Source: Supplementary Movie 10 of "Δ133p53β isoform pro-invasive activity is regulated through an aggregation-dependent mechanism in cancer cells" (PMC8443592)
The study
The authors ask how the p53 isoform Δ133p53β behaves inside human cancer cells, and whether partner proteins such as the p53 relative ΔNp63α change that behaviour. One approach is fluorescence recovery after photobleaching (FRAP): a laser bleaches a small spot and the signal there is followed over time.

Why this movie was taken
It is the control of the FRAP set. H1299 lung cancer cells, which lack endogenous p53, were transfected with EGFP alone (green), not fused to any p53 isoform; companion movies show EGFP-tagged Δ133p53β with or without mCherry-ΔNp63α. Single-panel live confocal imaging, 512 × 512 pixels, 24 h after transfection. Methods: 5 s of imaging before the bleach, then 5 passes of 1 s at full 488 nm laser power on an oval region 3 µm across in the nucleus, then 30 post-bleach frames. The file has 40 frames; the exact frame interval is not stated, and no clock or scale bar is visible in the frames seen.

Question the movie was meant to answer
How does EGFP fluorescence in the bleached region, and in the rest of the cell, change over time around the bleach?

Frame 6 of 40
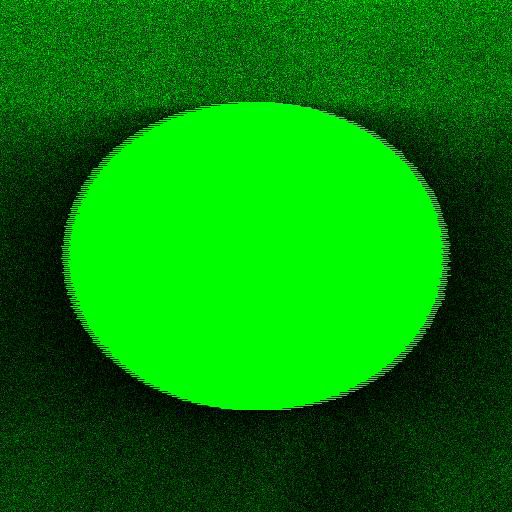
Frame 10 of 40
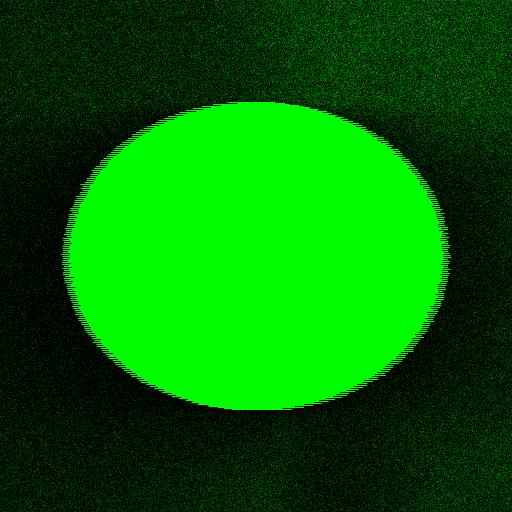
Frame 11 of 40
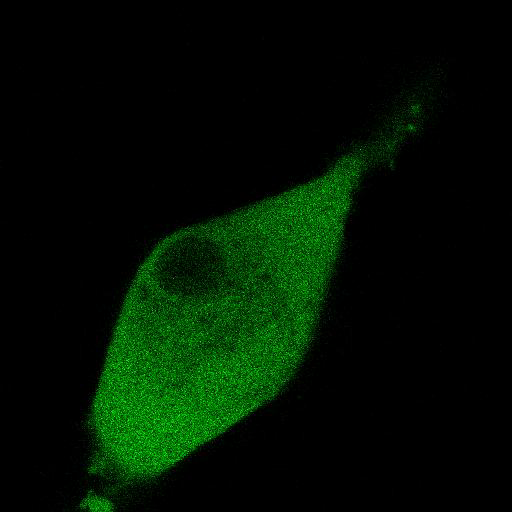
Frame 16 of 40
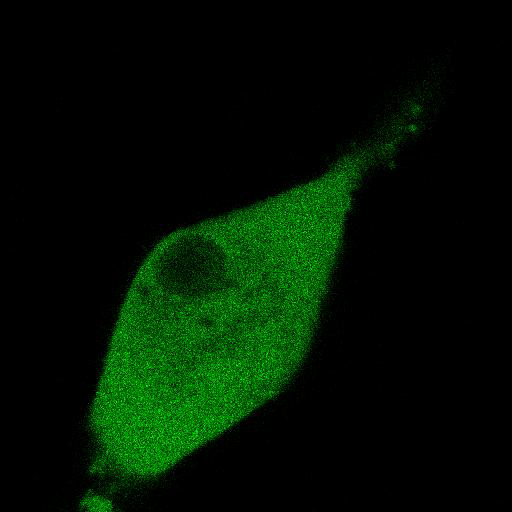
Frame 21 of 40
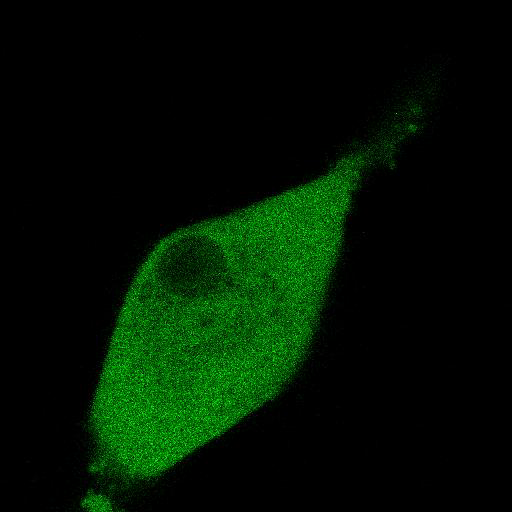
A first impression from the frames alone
Most EGFP destroyed in this section seems to come from the cytoplasm, more than slow leakage from the compartment can explain. The compartment occupies only about a tenth of the body section by eye, so its roughly 73% loss is smaller, summed over area, than a 13-20% loss across the cytoplasm. Over all 30 post-bleach frames the compartment regains only about 20% of its pre-bleach signal, so exchange across its border looks too slow to have carried that much bleached EGFP out during five passes. The inference is that the beam also bleached cytoplasmic EGFP directly, above, below or beside the nucleus. A bleach described as nuclear would then act on two pools, which matters when this control is compared with a nuclear Δ133p53β. Section area is not volume, so a thick nucleus under thin cytoplasm would weaken the argument.

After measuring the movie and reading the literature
A "nuclear" bleach also bleached the cytoplasm directly
In the one control cell filmed, most fluorescence lost from the imaged slice was lost from the cytoplasm, more than slow leakage from the nucleus-like compartment can explain, so the laser very probably bleached cytoplasm directly, by a route that is not settled.

What cannot be tested comes first: there is no z-stack, DNA stain or second EGFP control cell. Everything below concerns one cell, and 'nucleus' is inferred.

Free EGFP crosses the nuclear envelope about 100 times more slowly than it diffuses within either compartment (PMC5388937). A bleach confined to the nucleus should therefore leave the cytoplasm almost untouched for a few seconds. In this cell it did not. The round compartment, 6% of the section, falls to 0.28 of its starting signal and climbs to 0.48. The cytoplasm falls to 0.79 and settles at 0.86. In the section, 83% of the loss at the first post-bleach frame is cytoplasmic. Drift, saturation and detector gain do not explain it.

Leakage is a poor cause. Exchange is 0.011-0.013 per frame, about one second each by Fig. 6e. At that rate five passes export 0.04 of the compartment's content; the settled section loss equals 2.2. The gradient beside the compartment also fades while the compartment is still dark, so its source ended with the laser. Volume could change the numbers, and a burst of leakage during the flash cannot be measured.

Direct bleaching is therefore well supported; its route is not settled. The zoomed bleach frames show a strip that starts even and splits into 0.29 and 0.54 of its first value, matching the compartment and the cytoplasm just right of it. Cytoplasmic loss is strongest on that side. Fitting the zoomed field puts the oval touching or just over the right border, about 90% inside (0.86, against 0.81 for wholly inside), and the same fit finds the true spot in movie 12 within 2 px. But an implausible placement at the cell edge scores 0.85, and a tenth of the oval is a small overlap. The light cone above and below may matter as much.

The pattern is not general. In movie 12, with the oval deep in the nucleus, cytoplasm loses 8-10% and the nucleus bears 3.5 times more of the loss: cytoplasm dominates in 1 of 2 testable cells. Movie 11 cannot be divided into pools.

In the text, Fig. 6 and supplements read, the paper calls this a nuclear bleach and reports only recovery. The nearest paper, PMC11455965, already describes whole-nucleus depletion from a small spot, slow envelope exchange and correction for bleach loss. What remains is a caution about one example cell; whether the pooled curve shares it is unknown.

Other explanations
1. Bleached EGFP leaked out of the compartment. For: exchange is real (0.011 per s). Against: budget and gradient above; over frames 20-40 the compartment gains 0.0046 per frame while cytoplasm is flat (-0.0001 +/- 0.0001), implying a compartment/cytoplasm content ratio near 0.02 +/- 0.02, whereas leakage needs about 3.3. This mass balance is rough because the cytoplasm was still mixing (far shells falling, near ones rising). About 4%.
2. The flash briefly ruptured the border. Against: early k 0.0133 is close to later 0.011 and the left/right zones separate during the passes. Not excluded directly, as no exchange rate can be measured during the flash. About 3%.
3. Light cone only, oval wholly inside. For: expected for one-photon bleaching; movie 12 loses 8-10% of cytoplasm with a fully nuclear oval, though fading or leakage may contribute. Against: lower fit (0.81 vs 0.86) and one-sided loss. About 30%; it still means direct bleaching.
4. Lower-power zoomed imaging around the oval bleached cytoplasm in the field. Not tested; also direct bleaching.
5. Reversible EGFP dark state or detector depression. May add to the rise in section total, 0.76 to 0.84; does not fit the lasting 14% loss with a steady reference object. About 3% as main cause.
6. Thick nucleus under thin cytoplasm: no z-stack; the rough mass balance argues against it.

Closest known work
Nearest: PMC11455965 (opened): a bleach area smaller than the nucleus darkens the whole nucleus for mobile CapG-GFP, envelope exchange takes minutes, curves are corrected for loss due to the bleach. Same: whole-compartment depletion, slow border. Left as new: only the split of loss between two pools in this one published control cell.
PMC5388937 (opened): review; EGFP slowed about 100-fold at the envelope.
PMC3557157, PMC5780497 (opened): FLIP of EGFP with a nuclear barrier and depletion zones; in PMC5780497 the bleach area is in cytoplasm by design.
PMC6451077 (opened): diffusion during several bleach frames biases FRAP; assumes an axially extended bleach.
PMC4169462 (opened): GFP photoswitching artefacts.
PMC5910415 (listing only): FRAP with bleach inhomogeneity and geometry.

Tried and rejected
Raw-intensity registration was ambiguous; a script error followed; bleach-ratio registration favours the border but a left-edge placement scores almost as well (0.85 vs 0.86). Zoom 14-20 in a check gave 45-88% of the oval inside; at zoom 16-18 the best fits give 88-92%, so a large overlap is not supported. First movie 12 mask wrongly included cytoplasm; replaced. Movie 12 goes against a general claim: its nucleus loses most. Envelope rupture: no raised early exchange. Drift, gain loss, saturation, duplicates: rejected. No pixel size, so no diffusion coefficient.

